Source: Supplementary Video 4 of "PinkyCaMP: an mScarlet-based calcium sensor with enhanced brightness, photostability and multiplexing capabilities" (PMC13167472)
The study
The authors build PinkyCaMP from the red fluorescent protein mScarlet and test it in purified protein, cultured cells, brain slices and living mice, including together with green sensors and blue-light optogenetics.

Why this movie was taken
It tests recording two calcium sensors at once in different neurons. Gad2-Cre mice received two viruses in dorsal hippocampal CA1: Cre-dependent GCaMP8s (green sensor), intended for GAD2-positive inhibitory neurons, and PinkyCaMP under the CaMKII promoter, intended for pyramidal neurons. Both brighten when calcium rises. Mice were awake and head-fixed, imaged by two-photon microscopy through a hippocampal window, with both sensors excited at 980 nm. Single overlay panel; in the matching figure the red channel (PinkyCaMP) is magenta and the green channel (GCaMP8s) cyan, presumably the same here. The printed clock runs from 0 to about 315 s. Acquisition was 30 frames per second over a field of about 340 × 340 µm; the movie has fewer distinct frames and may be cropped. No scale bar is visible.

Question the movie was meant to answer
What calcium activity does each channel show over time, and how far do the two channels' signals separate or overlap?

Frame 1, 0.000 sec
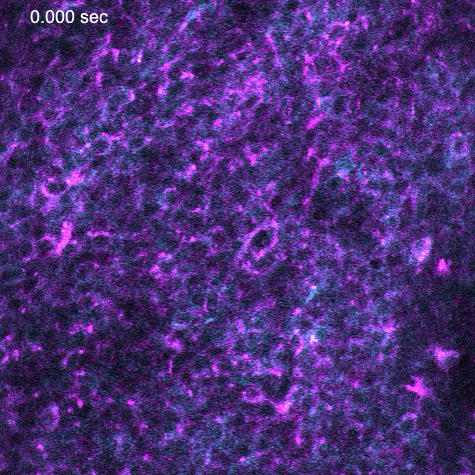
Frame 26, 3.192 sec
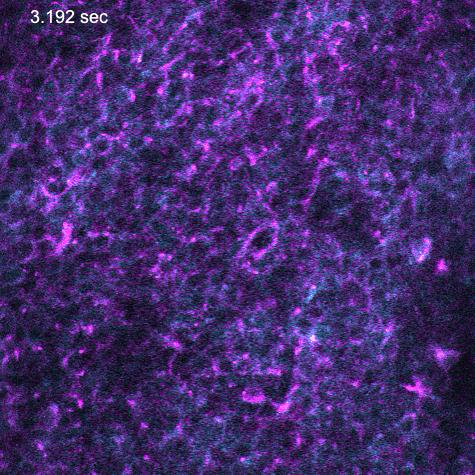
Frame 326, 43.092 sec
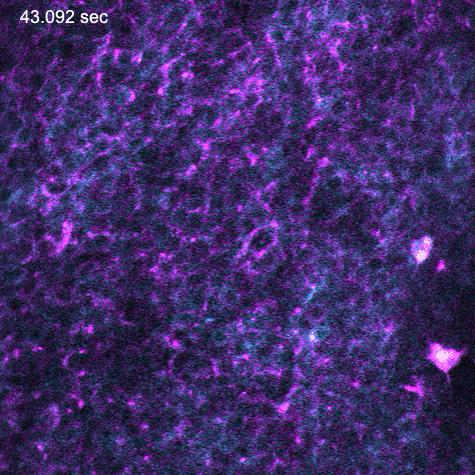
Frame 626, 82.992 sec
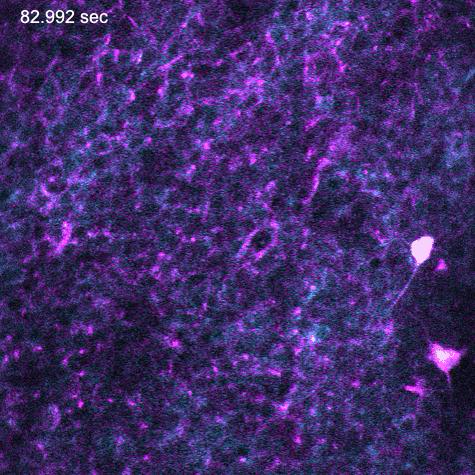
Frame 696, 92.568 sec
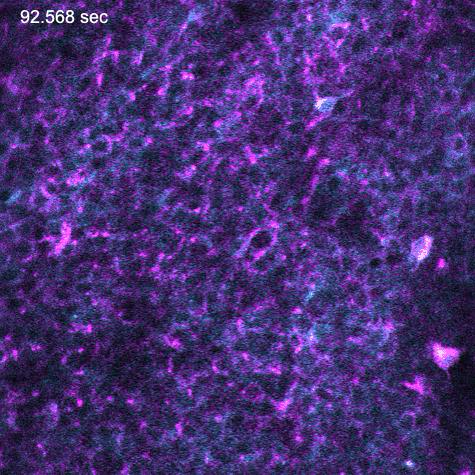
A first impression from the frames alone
Most strongly active neurons brighten in both sensors, although the design intended one sensor per cell type. Seen in frames: the oval, lower-corner and small somata rise in both channels in bout after bout, including at unsaturated levels and in the oval cell's thin neurite. Other somata (the low cell, a far-edge soma) brighten in PinkyCaMP with GCaMP8s flat, so uniform bleed-through does not explain it. My earlier count was about 12 of the 15 strongest GCaMP8s-active sites. Established: CaMKII-promoter viruses can label some hippocampal interneurons. Inference: either the CaMKII-driven virus leaks preferentially into very active GAD2 cells, or this file was exchanged with the both-sensors-in-the-same-neurons movie. In the first case 'pyramidal' PinkyCaMP signals include interneurons. In the second the archive is mislabelled.

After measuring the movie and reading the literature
Two-sensor neurons explained by swapped video files
Most active spots in this movie (54 of 61) brighten in both red and green because the file shows the paper's "both sensors in the same neurons" recording, apparently exchanged with the video meant to show separate cell types.

Limits first: raw metadata, separate raw channels, single-sensor controls and tissue staining, which the first reader asked for, were not available. The figure match was read by eye and not blinded.

The label says this movie separates inhibitory cells (green sensor) from pyramidal cells (red sensor). The pixels say otherwise. Of 61 strongly active spots, 54 brighten above 5 SD in both channels together. This persists where nothing is saturated: r is 0.96 in the small soma and 0.98 in the low-left cell. The observation is confirmed, with one correction: red-dominant cells mostly have weak green, not none.

Uniform leakage does not explain it, because the green-to-red ratio spans 0.20 to 2.67 among dual spots. My decay-speed comparison could not separate the sensors and gives no help either way.

The other two-colour file, labelled "same hippocampal neurons", has only 3 of 71 dual spots. Its green somata are sparse and separate, as a Gad2-Cre animal should look. Each file behaves as though it carried the other's label.

The figures support this for both files. Extended Data Fig. 8, the same-neuron experiment, shows this movie's field. All 12 oval-cell transients read from its trace coincide with movie peaks; shifted lists reached at most 5 of 12, and three other cells did not match beyond chance. Extended Data Fig. 7, the Gad2-Cre experiment, shows the other file's field. Placing its printed regions on that file reproduces, by eye, the events of red cells 1, 2 and 3 and the shared plateaus of green cells 2, 4, 6 and 8.

So the two supplied videos are exchanged, about 99% likely. Who made the exchange is untested. Dual brightening here is the intended result of Syn-PinkyCaMP plus CaMKII-GCaMP8s. The authors already plot it and attribute unequal amplitudes to expression level; that cause was not tested here.

The leak of a CaMKII virus into interneurons is a published effect elsewhere (PMC10088982), but this movie cannot test it. In the real Gad2-Cre file, three green regions show small correlated red rises, for example 22 against 108. The paper reports minor green-to-red crosstalk and suggests neuropil; faint co-expression is not excluded.

No new biology remains. The practical point is that the archived Video 4 should not be used as evidence against cell-type separation. One search and the passages read showed no correction.

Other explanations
1. CaMKII-virus leak into GAD2 cells: a published effect in other areas (PMC10088982), but it requires this field to be the Gad2-Cre animal; the figure fields and traces say it is not. Under 1% for this movie. Leak in the true Gad2-Cre file is not excluded: it has 3/71 dual spots, and green ROIs there show small red rises (GAD 2: dG 108, dR 22, r 0.94; GAD 4: 89/12, r 0.78; GAD 8: 83/11, r 0.81), which could be crosstalk, neuropil or faint co-expression.
2. Bleed-through as the main cause: about 2%. Ratios span more than tenfold here, and in the other file strong red events carry little green (126/13, 125/5). Single-sensor controls do not exist in the material, and display scaling may differ between files, so a minor contribution is untested.
3. Saturation, motion or clipping: under 1%; unsaturated samples stay correlated.
4. Figures wrong rather than videos: about 1%. Text, legends and labelling patterns agree with the figures (sparse separate green somata for Gad2-Cre, dense green cell layer for CaMKII-GCaMP8s).

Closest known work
PMC13167472 (source, opened): same field and same dual traces in Extended Data Fig. 8; only the video label differs. What is left as new is the file exchange alone. PMC10088982 (opened at keyword passages): CaMKIIα-promoter AAVs label GABAergic types covering about 60% of inhibitory cells in cortical structures; bears on the leak rival, not on this field. PMC4846379, PMC3586699, PMC11663848: search listings only, not opened.

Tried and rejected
Saturation; neuropil or global change (local-ring and frame-median subtraction); uniform bleed-through (ratio spread). Decay comparison was uninformative and gave no support for two sensors of different speed: of 47 spots green was faster in 7, equal in 26, slower in 11 (about 0.5 s sampling, smoothing, saturation). The spot detector under-counts tonically active green cells in the Video 5 file (18 of 71 spots were green-led), so 3/71 is a count of strong events, not of co-expression. Computational registration to figures could not be run: figure files were not in the sandbox. The first attempt at the second movie ran out of memory and was rerun.

